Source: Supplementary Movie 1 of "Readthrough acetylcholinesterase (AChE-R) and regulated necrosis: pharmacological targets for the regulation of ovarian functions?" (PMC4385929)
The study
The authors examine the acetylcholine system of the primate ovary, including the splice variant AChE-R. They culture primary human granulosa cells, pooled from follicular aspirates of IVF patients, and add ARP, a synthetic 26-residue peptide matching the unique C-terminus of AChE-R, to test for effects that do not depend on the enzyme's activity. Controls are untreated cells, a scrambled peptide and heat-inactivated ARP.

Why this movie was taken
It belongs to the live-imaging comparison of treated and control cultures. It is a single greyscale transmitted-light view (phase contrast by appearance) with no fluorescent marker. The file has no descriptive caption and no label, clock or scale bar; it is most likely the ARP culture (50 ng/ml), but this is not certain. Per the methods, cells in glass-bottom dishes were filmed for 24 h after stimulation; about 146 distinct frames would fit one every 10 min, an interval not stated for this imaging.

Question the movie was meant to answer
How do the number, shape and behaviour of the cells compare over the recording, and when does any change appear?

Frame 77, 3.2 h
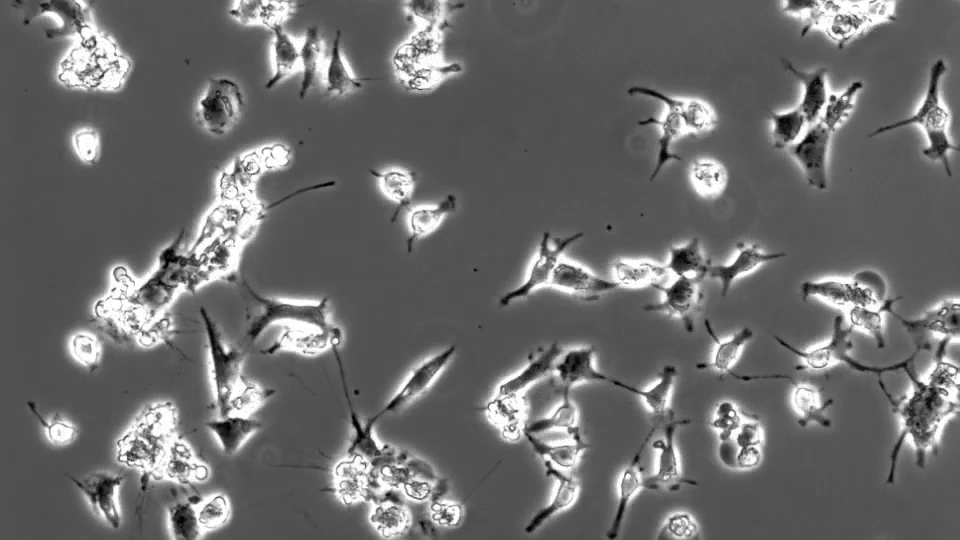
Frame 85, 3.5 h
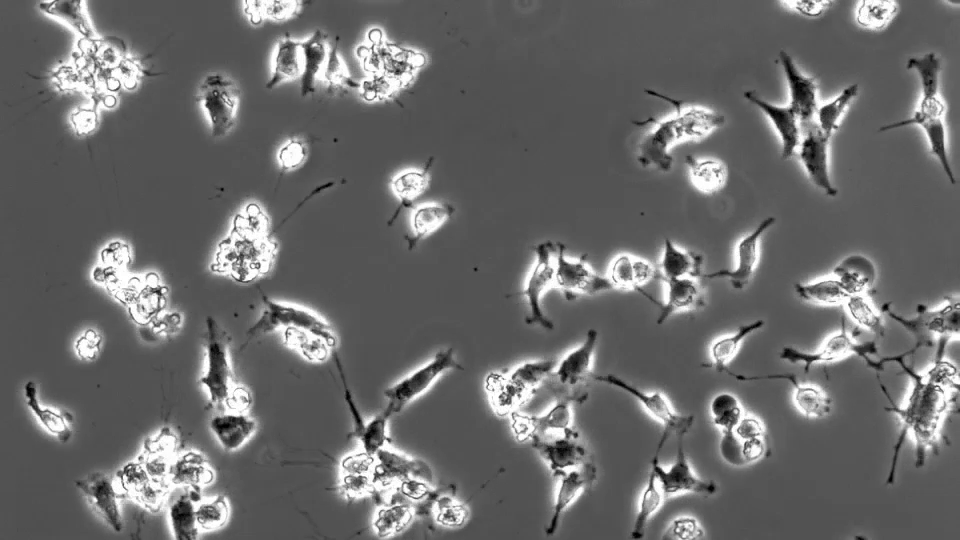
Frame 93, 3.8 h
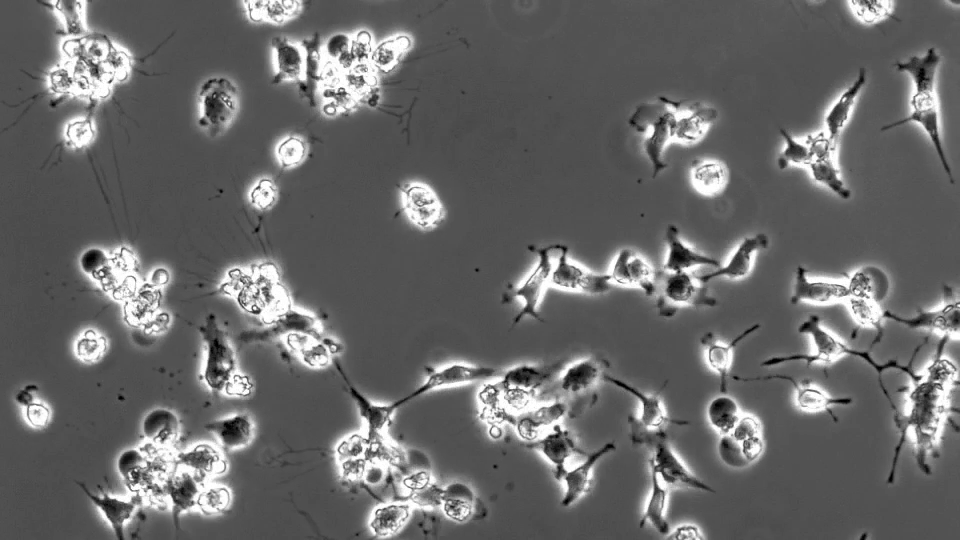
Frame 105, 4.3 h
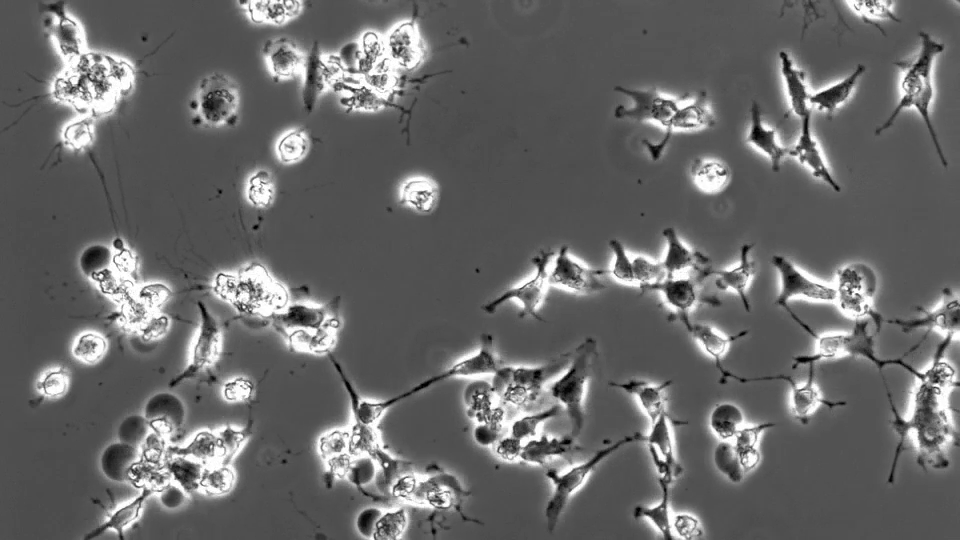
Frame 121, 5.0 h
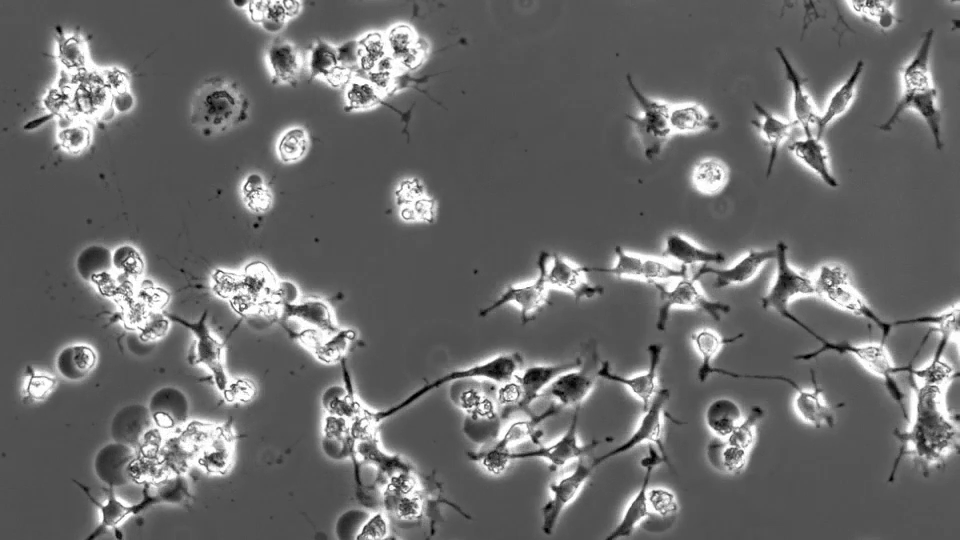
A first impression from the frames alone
A cell seems to blister, lose the blister, and only then contract and die, reversing the usual order. The frames show a large smooth phase-dark blister on a right-hand cell from about 3.2 to 4.8 h. It is gone by 5.0 h as the cell elongates. By 5.2 h two cells at this place collapse into a blebbed mass, which blisters again by 5.7 h. My notes read the blister loss as recovery and did not connect it to the collapse. If the same cell is involved, blister loss came only minutes before terminal contraction, and blistering came before contraction as well as after it. One inference is early membrane injury that was repaired or vented, followed by a calcium-driven contraction. ESCRT-III repair of plasma-membrane damage is known from other work on regulated necrosis.

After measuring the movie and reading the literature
A live neighbour hides a dead cell's blister
The blister most likely belongs to a cell that had already shrunk; its outline stayed visible in all but one picture while live neighbours tugged at it, and a neighbouring cell then contracted, so the film does not show a cell losing a blister and then dying.

The claim was that one granulosa cell blistered, lost its blister, and only then contracted and died. What speaks for it is a single picture: at 5.0 h no smooth rim can be found (1% clean fits, as in shams), and the rim becomes harder to fit in the half hour before. Death, calcium and membrane repair cannot be tested in this film, which has no dye or reporter.

Following every distinct picture (about 10 min apart) suggests that several cells were merged into one. The blister adjoins a small, bright, lobed body (C) that is already contracted by 1.5-2.0 h; the blister appears at 2.2-2.3 h. Small processes beside C just before then leave some doubt about its outline. Two live cells touch it, A at the left and B at the lower right, and these are the cells that elongate at 4-5 h.

From 4.5 to 4.8 h, when the blister seemed to be going, its rim is visible around the body once contrast is corrected locally. Fitted radii are 21-23 px before, 21-22 px during, and 23 px at 5.2 h. Jittered seeds agree, and the rim fits cleanly more often than any sham in 8 of 9 pictures tested (21% or more against at most 11%), although hand-chosen arcs favour the real frames. In the 5.2 h picture A has become a blebbed mass and the crescent is back. Fits at 5.3-6.0 h are partial and uneven. By 6.3 h there are three blisters, consistent with one old and two newer ones (inferred).

In 5 of 5 cells I could follow in the main movie, contraction or lobing preceded the blister, as it did in the one blebbed mass of Movie 2. These were picked for being trackable, so they show that the usual order occurs, not that it is universal. No cell was seen to lose a blister and then contract.

I therefore reject the reversed order as described. Rotation and overlap are the simplest reason for the one blank picture; a brief deflation cannot be excluded. The source paper, the nearest I opened, already reports cytoplasmic ballooning (Fig. 4c) and LDH release blocked by Nec-1 and NSA (Fig. 5). Reviews cover ESCRT repair in necroptosis, but nothing here bears on it. Nothing is left as new: the finding is best read as a tracking error in a crowded group.

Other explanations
1. Blister repaired, shed or vented, then calcium-driven contraction of the same cell. For: no rim at f121. Against: rim of similar radius at f109-117 and f125; C contracted before blistering. Mechanism not testable here. About 5%.
2. Brief real deflation on an already contracted cell, with re-inflation by f125. For: declining clean-fit share, then none at f121. Against: similar size before and after, and the rim's visible move from side to concentric. About 5%; would not reverse the order.
3. The first blister burst and later ones are new. For: small partial fits at f137 and f145. Against: full-size crescent already at f125. About 2%.
4. Splice, drift or focus artefact. Against: the doublet's blisters persist through the same frames; repeats are only the regular 4-frame holds. Under 1%.

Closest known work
Nearest: PMC4385929 (opened), the source paper: same ballooning death. Left over is only the single-cell order contraction then balloon, in a handful of cells, and I do not claim it as new.
PMC5752838 (opened in passages): review; MLKL-driven swelling, and ESCRT-III shedding damaged membrane as bubbles. Differs: no blister loss then contraction; nothing here tests ESCRT.
PMC9622947 (opened in passages): review of ESCRT delaying necroptosis; the idea behind the claim.
PMC10329692 (opened in passages): neuronal cells recover from blebbing after stressor removal; small blebs, other cells.
PMC6551822 (opened in passages): necroptotic bodies of about 0.2-0.8 um; different in size.
PMC12779560 (abstract only): ballooned cells when SIGLEC12 is lost.

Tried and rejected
An automatic circle finder failed: it scored up to 1.77 before any blister existed, against about 1.5-2.1 on clear crescents. Not used. Tight linear contrast saturated the halos and hid the rim at f109-117; local normalisation recovered it. Searches on reversible ballooning and on contraction before ballooning showed no matching report among the titles and openings returned.

